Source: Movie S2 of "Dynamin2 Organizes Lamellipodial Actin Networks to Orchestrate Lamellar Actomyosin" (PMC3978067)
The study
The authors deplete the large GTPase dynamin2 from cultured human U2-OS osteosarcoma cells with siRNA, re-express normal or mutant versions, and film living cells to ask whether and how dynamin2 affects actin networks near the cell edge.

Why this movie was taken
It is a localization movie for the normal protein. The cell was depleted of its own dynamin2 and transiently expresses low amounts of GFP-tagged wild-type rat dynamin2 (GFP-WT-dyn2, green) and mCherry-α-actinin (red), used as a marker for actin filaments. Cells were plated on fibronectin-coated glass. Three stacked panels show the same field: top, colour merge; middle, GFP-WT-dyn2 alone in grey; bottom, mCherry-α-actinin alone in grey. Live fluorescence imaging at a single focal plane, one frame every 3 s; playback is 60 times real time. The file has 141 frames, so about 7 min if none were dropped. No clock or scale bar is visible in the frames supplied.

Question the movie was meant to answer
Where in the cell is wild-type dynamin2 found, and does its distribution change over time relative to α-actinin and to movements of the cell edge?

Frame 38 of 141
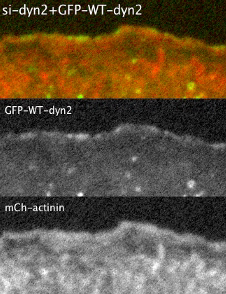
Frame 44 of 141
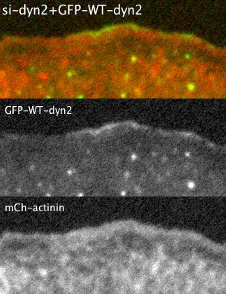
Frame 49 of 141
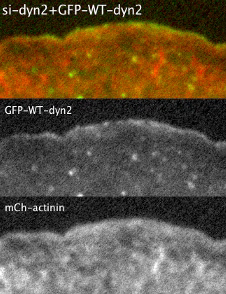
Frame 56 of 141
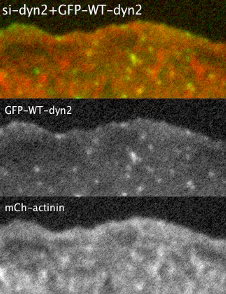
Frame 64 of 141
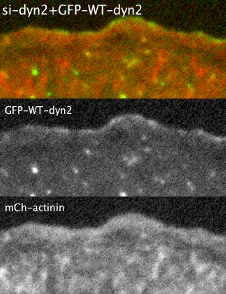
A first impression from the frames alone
Dynamin2 and protrusion pass along the edge with a preferred direction, even toward stalled edge. Seen: a segment in the trough (38-41) is followed by signal on the left shoulder and crest (44-45) and then on the crest and right flank (49-53). A later round runs from the dome to the corner and the secondary bulge beyond it (93-113). The summary reports a net left-to-right bias, weaker in the last third. Known: excitable actin-assembly waves travel laterally in other cells. Inference: each stretch recruits dynamin2 in turn, and refilling of a stalled crest suggests an end to a refractory period. A one-way bias would need a gradient along the edge, for example in signalling, tension or adhesion. A few rounds in one field could produce a bias by chance.

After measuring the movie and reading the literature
Dynamin2 spreads sideways along the edge, both ways
In one filmed cell the zone where the edge pushes out can spread sideways at roughly 20 micrometres a minute, with dynamin2 brightening about 3 seconds after the edge advances, but spread occurs in both directions and an objective event count shows no preferred one.

The preferred direction does not hold up. The first reader saw dynamin2 and protrusion pass left to right along the edge, twice, and suggested a directional bias and refilling of a stalled crest. I traced the edge in the α-actinin channel and unrolled dynamin2 and edge velocity. An objective count in this cell gives five dynamin2 events, two rightward and three leftward (p=0.69). At a lower threshold it is six to three of thirteen, so the count is soft. A net lag asymmetry to the right exists (p=0.02), but it is one of several statistics tried and is gone without frames 27-75 (p=0.27).

One passage is real. In frames 34-52 the bright segment moves from the trough over the crest to the right flank at about 8 px per frame, near 20 µm/min on the Fig. 2A scale, beyond surrogates of the same texture without direction (p=0.008). From the same shoulder a leftward run in frames 42-54 is the strongest 100 px path in either direction. The second passage claimed, dome to secondary bulge at 93-113, is no better than random; there the left-shoulder event runs left while the right corner creeps out.

Dynamin2 follows local advance by one frame (r=0.67; at most 0.13 in time-shifted controls), in four of four edge regions, and 2% of dynamin2-rich pixels lie at a non-advancing edge. The crest held little dynamin2 while still and filled as it moved again, so it was not a stalled edge that refilled. Against a purely local account, a rightward asymmetry of about 2 sd remains after velocity is regressed out.

Other cells: S61D shows lateral dynamin2 spread, with bands both ways. ΔPRD and T141A edge-velocity paths do not exceed surrogates, and none of four usable cells shows a preferred direction. S4 and S6 could not be traced, and there is no second wild-type cell to test.

The paper reports dynamin2 at advancing and not retracting edges, with kymographs perpendicular to the edge that cannot show sideways travel. Bulges that split and travel both ways along the edge are long known, as summarised in PMC3914813. What is left is small: dynamin2 rides such spread, seen in one wild-type and one mutant cell. Cause and mechanism (excitable actin, refractoriness, a gradient) are untested.

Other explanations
1. Cell-wide gradient giving a preferred direction. For: net asymmetry p=0.02-0.06 in dynamin2. Against: events 2 right, 3 left of 5 (p=0.69), leftward run p=0.025, velocity p=0.07-0.46. About 6%.
2. Independent patches lining up by chance. For: weak points along every path; segmentation splits round 1 in two. Against: round 1 path p=0.008 to <1/120 against surrogates of the same power spectrum; contiguous spread in frames 40-49. About 10% for round 1; quite possible for the later events.
3. Edge tracing, drift or focus. Against: actinin in the same band shows no asymmetry (-0.04) and little velocity coupling (r=0.15); the fixed α-actinin streak stays in place in the supplied frames. Under 5%. The right-corner creep at 94-109 is probably the bulge outline widening.
4. Refilling of a stalled crest after a refractory period. Against: crest dynamin2 was low while still (38-42) and rose together with renewed advance (42-50). Refractoriness itself untested.

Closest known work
Nearest opened: PMC3914813, Formation of Transient Lamellipodia. Its introduction cites Döbereiner 2006 (lateral membrane waves as a universal pattern of motile cells) and Machacek & Danuser 2006 (V-state: random bulges splitting and travelling along the leading edge in different directions). Same: two-way lateral spread. Left as new: dynamin2 riding it, in one WT and one S61D cell. The two primary papers were not opened.
PMC3978067 (opened): same movie; dynamin2 at the advancing edge; no lateral analysis.
PMC7380942 (passages read): Rac/Rho waves front to rear, not lateral along the lamellipodium.
PMC3305346 (abstract only): Dictyostelium curvature waves about 35 µm/min, leading edge to back.
PMC5762918 (abstract only): fast cortical F-BAR waves in immune cells.
PMC3542403 (Allard & Mogilner): not in the open collection.
Ten searches gave no title or abstract describing dynamin2 in lateral edge waves.

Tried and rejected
First half-maximum edge trace failed over labels, replaced by a gradient path. Actinin enrichment as wave marker: no asymmetry, -0.04. Peak lag in windows under 50 frames: unstable, often at the ends of the lag range. Dome-to-flank path 93-109: rejected, 55th percentile; right-going path 120-135: 78th percentile. Event count for direction: no preference, and depends on threshold. S4 and S6: edge traces unreliable. S5: viewed only.

